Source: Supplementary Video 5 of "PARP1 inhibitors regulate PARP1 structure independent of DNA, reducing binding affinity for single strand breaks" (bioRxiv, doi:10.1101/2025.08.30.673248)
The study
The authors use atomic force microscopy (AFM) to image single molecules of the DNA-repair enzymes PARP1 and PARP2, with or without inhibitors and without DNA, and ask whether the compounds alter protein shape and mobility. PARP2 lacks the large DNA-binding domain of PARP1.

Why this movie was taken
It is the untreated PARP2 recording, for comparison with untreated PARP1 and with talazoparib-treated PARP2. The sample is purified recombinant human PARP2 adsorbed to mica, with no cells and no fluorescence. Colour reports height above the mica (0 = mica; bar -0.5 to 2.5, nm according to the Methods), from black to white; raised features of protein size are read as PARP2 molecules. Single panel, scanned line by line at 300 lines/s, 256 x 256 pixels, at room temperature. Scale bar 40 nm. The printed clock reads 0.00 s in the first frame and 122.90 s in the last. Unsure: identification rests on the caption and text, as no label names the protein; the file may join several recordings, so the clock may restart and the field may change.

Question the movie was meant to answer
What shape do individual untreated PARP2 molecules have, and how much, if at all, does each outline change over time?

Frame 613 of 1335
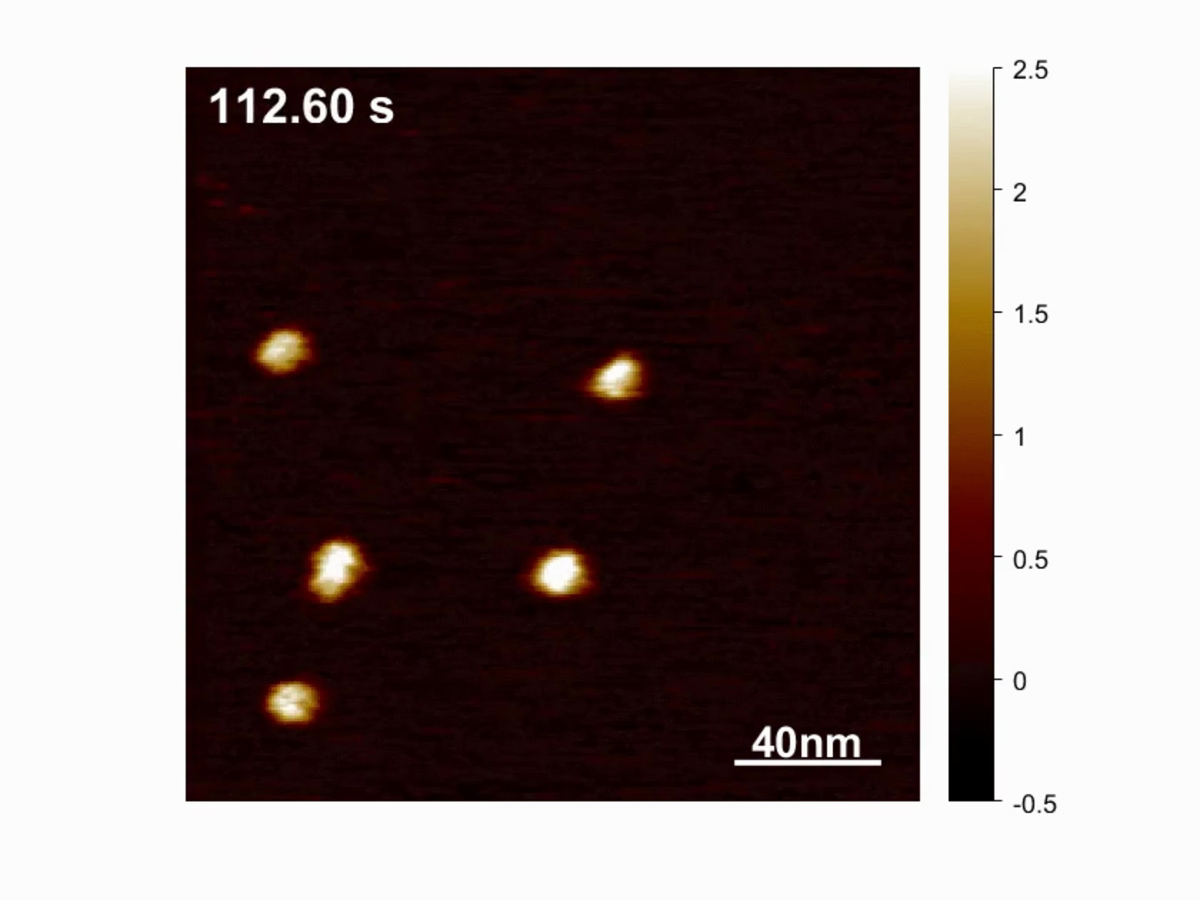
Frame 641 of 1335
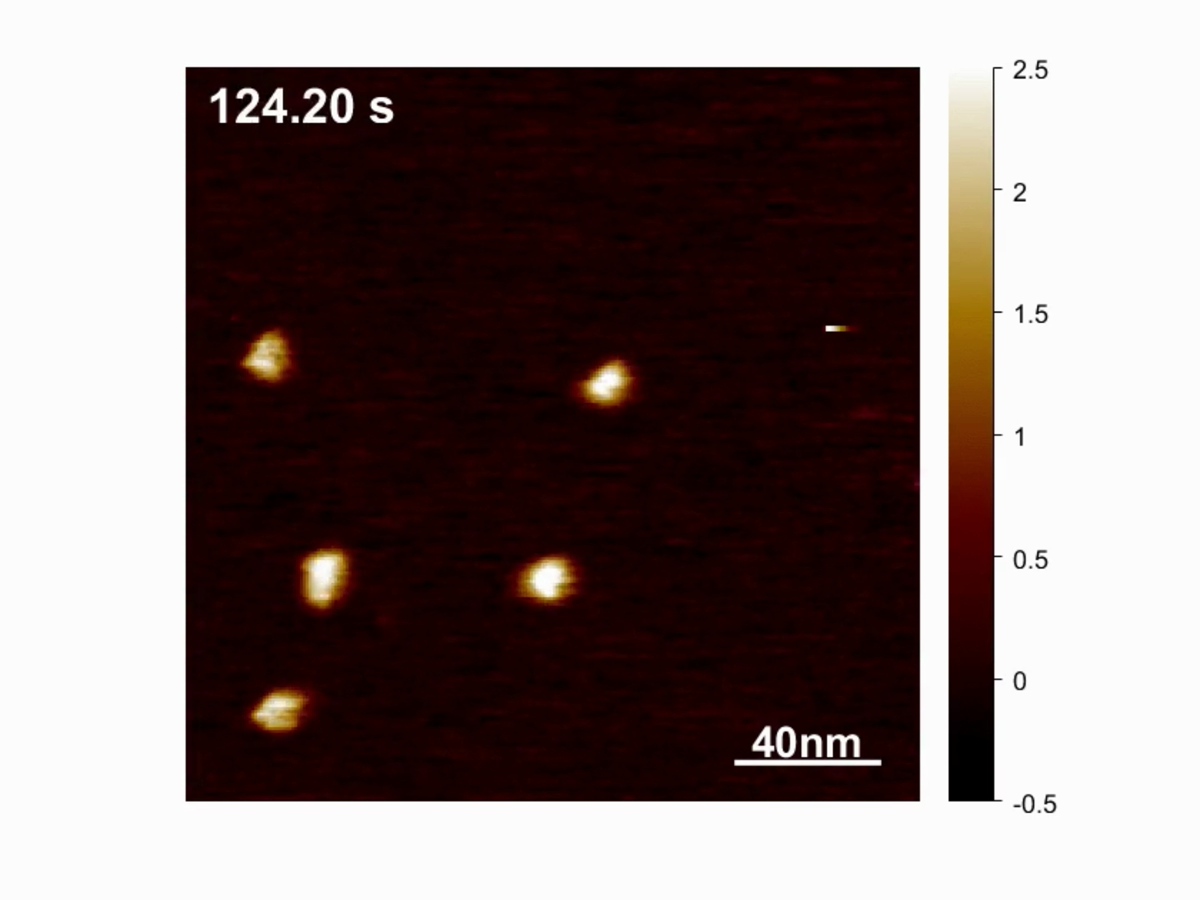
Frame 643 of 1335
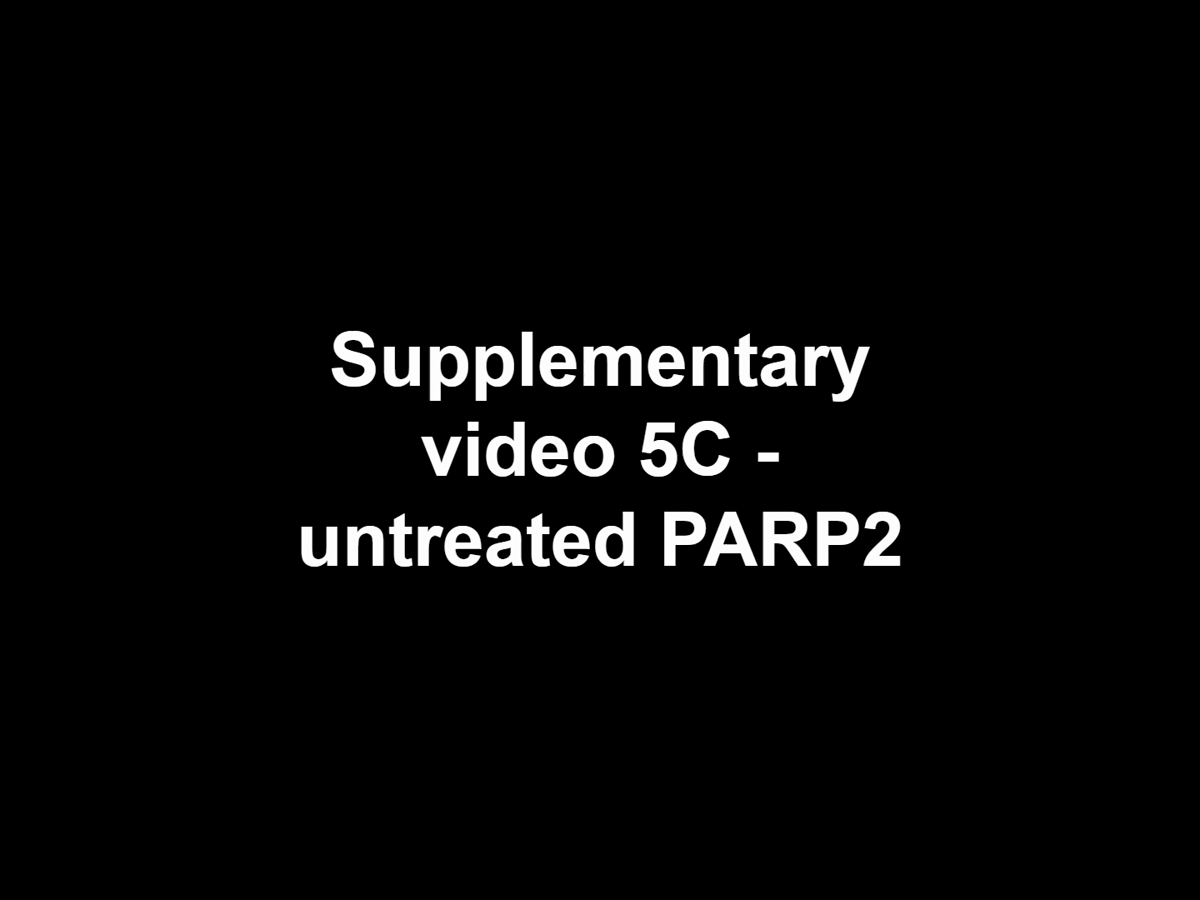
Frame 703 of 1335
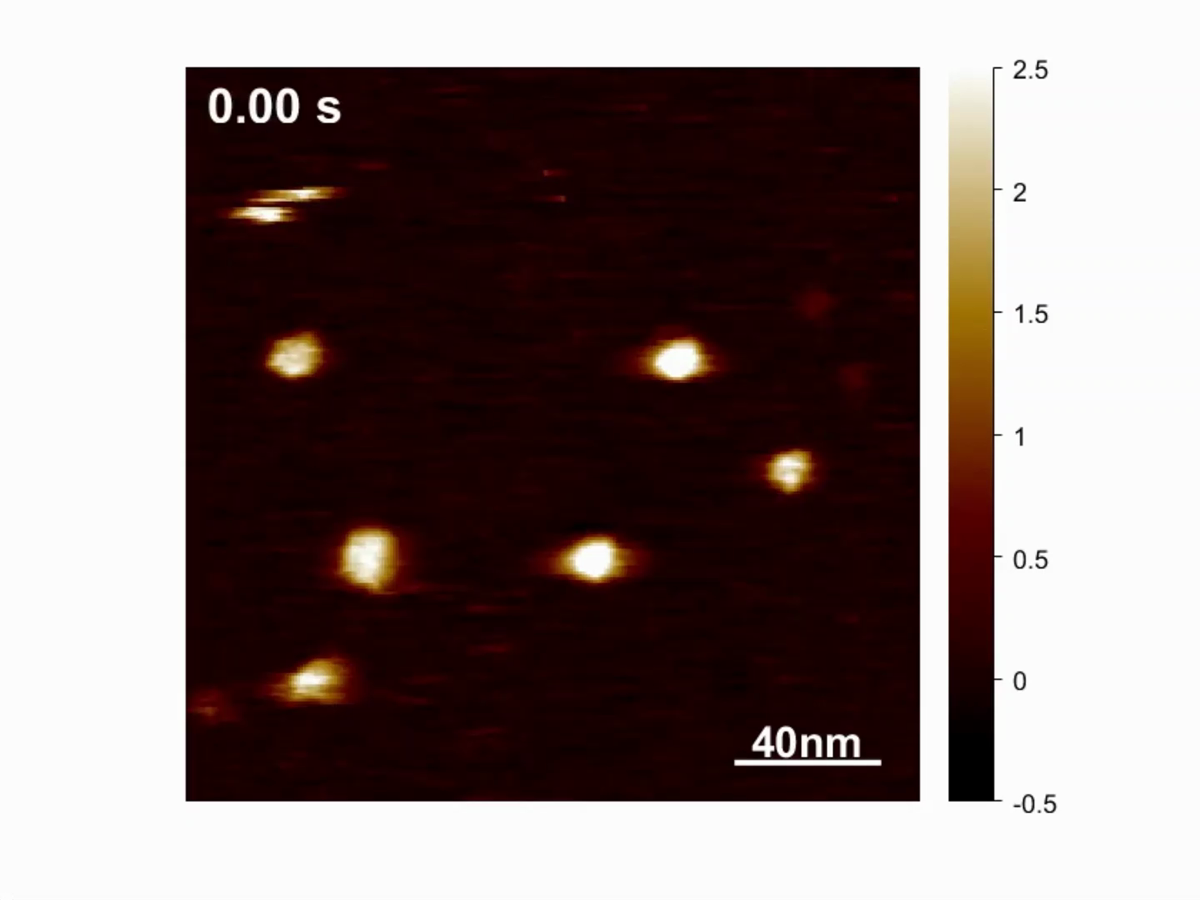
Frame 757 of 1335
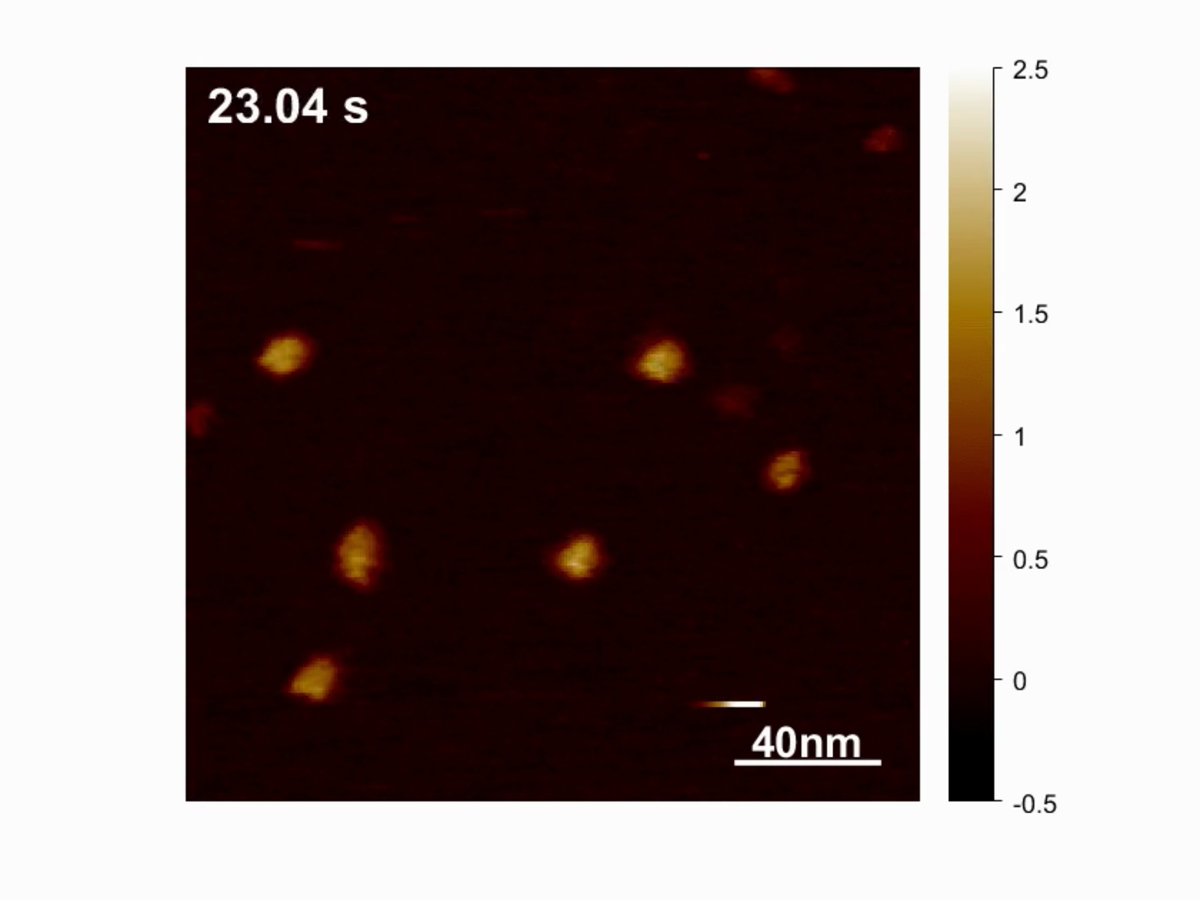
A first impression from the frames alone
One anchored PARP2 may switch to an elongated form and keep it for minutes, across two recordings. In 5B this molecule is roughly round until about 108.8 s. From about 110 s it is narrower and drawn out along the slow-scan direction. The notes follow this only to 124.20 s, but in 5C the matching molecule is elongated along much the same axis in every sampled frame from 0.00 to 119.00 s. If 5C follows 5B at the same place, this is an abrupt change in place lasting over two minutes, with no visitor seen attached afterwards. That differs from the scan-to-scan flicker that dominates the movie and from the 'mostly reversible' summary. It could be a slow domain rearrangement (WGR against catalytic region), a roll to a new resting face, partial flattening on mica, or a small piece gained. A change of tip shape is less likely, because its neighbours stay round or elongate along other axes, but it is not excluded. Identity across recordings and recording order are inferred.

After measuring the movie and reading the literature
One resting PARP2 abruptly becomes longer and narrower
One of five surface-bound PARP2 particles in one recording changes from a round to a longer, narrower outline within one scan (about 1.3 s) with little gain in size, and holds it for all 12 remaining scans; the cause is untested, and the claim that it keeps this form for minutes rests on an unproven link to a second recording in which its axis differs.

The cause of this event could not be tested: unclipped heights, trace/retrace scans, acquisition times and simulated AFM images are not available. What can be checked is the event itself and whether it is shared.

PARP2 is presented in this study as the uniform, single-lobed counterpart to a flexible PARP1. In recording 5B, 1 of 5 anchored particles passes from a round to a longer, narrower image between consecutive scans, 108.8 and 110.1 s, and keeps it for 12 of 12 remaining scans. This is its largest image change in 82 split points, and 4 of 4 neighbours are ordinary at that moment. It lengthens by about 1.4 nm along slow scan and its volume rises only about 4%. Turning the old outline in the plane does not reproduce the new one.

Several measurements weaken the stronger story. The change is 12th in size among 35 tracks, and in units of each particle's own scatter the neighbours reach similar peaks at other times. The particle made brief partial excursions towards the long form earlier, and its axis component fits a ramp as well as a step. The lead-in from 94.7 s coincides with a possible contact by a mobile molecule, but the lowest neighbour changes abruptly in that same frame, so a tip change may explain the lead-in and no trigger is shown. In 5C the matching particle is elongated on a different, slowly turning axis and loses its likeness to the late-5B form. Two of its four neighbours sit about 6-7 nm off, and the order of recordings is unproven. "The same form for minutes" is not supported.

I favour re-seating on mica (inference). A neighbour of similar initial volume is a two-lobed rod that swings in steps and later loses about a third of its volume, and PARP2 is reported as mainly dimeric in solution, so the particle may be a dimer. WGR-catalytic rearrangement remains possible, since free PARP2 is two flexibly linked domains by SAXS.

Under a limit chosen afterwards, abrupt volume-neutral changes occur in 2 of 20 untreated and 0 of 11 talazoparib-treated PARP2 tracks, and in 3 of 20 and 1 of 11 without the size limit; all the untreated cases are in 5B. No drug effect follows.

The paper neither reports nor plots the event; its circularity measure moves only from 0.893 to 0.879. The nearest work is the preprint's own PARP1 swapping and HS-AFM of other multidomain enzymes. What is left as new is a single PARP2 event.

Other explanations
1. Domain rearrangement within one PARP2 (WGR against catalytic domain), about 20%. For: one-scan step, nearly kept volume; free PARP2 is two domains on a flexible linker by SAXS. Against: no two lobes resolved in M, and M's volume is about 1.5 times that of L or late TL, so it may not be one molecule. Not separable from a roll here.
2. Tip-shape change, about 10% for the step itself. Against: 4 of 4 neighbours ordinary at 607. For: it is likely to explain part of the lead-in, because L changes abruptly at 571 and the difference maps from frames 529-565 to 607-640 correlate between particles (0.30-0.57 among neighbours, 0.19-0.46 for M). A changed tip can look different on differently shaped particles.
3. Gain or loss of a small piece, about 7%. Volume +4±2% and area +5% allow a very small gain, which clipping could hide.
4. Flattening on mica, about 7%. Against: the minor axis narrows and area barely grows.
5. Noise or display effect, about 1%.

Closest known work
Nearest, opened: source preprint 10.1101/2025.08.30.673248: same method, swapping lobes in single PARP1; PARP2 called single-lobed and uniform. Left as new: one event in one PARP2 particle of this video, not described there.
PMC13411425 (opened): HS-AFM of multidomain glycosyltransferases with repeated compact/extended transitions. Same kind of event, other proteins.
PMC5052650 (opened): SAXS of free full-length PARP2, dumbbell P(r), two domains on flexible linkers. Ensemble, no time course.
PMC8124814 (opened): light scattering proposes PARP2 is mainly a dimer (R_H 5.0 nm). No shape switching.
PMC7496922 (opened): the HS-AFM tip can disrupt even biotin-streptavidin binding under gentle scanning.
PMC8190142 (abstract only): DNA-induced PARP2 rearrangement by crystallography.

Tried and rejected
- Pure in-plane rotation: residual 0.20 nm.
- Common tip change at frame 607: 4 of 4 neighbours ordinary. Not rejected for the lead-in at 571, where L also changes.
- Visitor contact as trigger: not supported. It is 12 scans early and coincides with L's change.
- Gradual ramp: not rejected for the axis component; the full image steps in one frame after a weak lead-in.
- Large mass gain: +4% volume.
- 5D steps at 1249 and 1252: two particles near-simultaneously, +10 and +12% volume, treated as a shared effect.
- 5C as the same outline: axis and likeness differ.
- Untreated against talazoparib: 2 of 20 against 0 of 11 with a post hoc limit, 3 of 20 against 1 of 11 without; no claim. An earlier draft said 10 treated tracks; the table has 11.

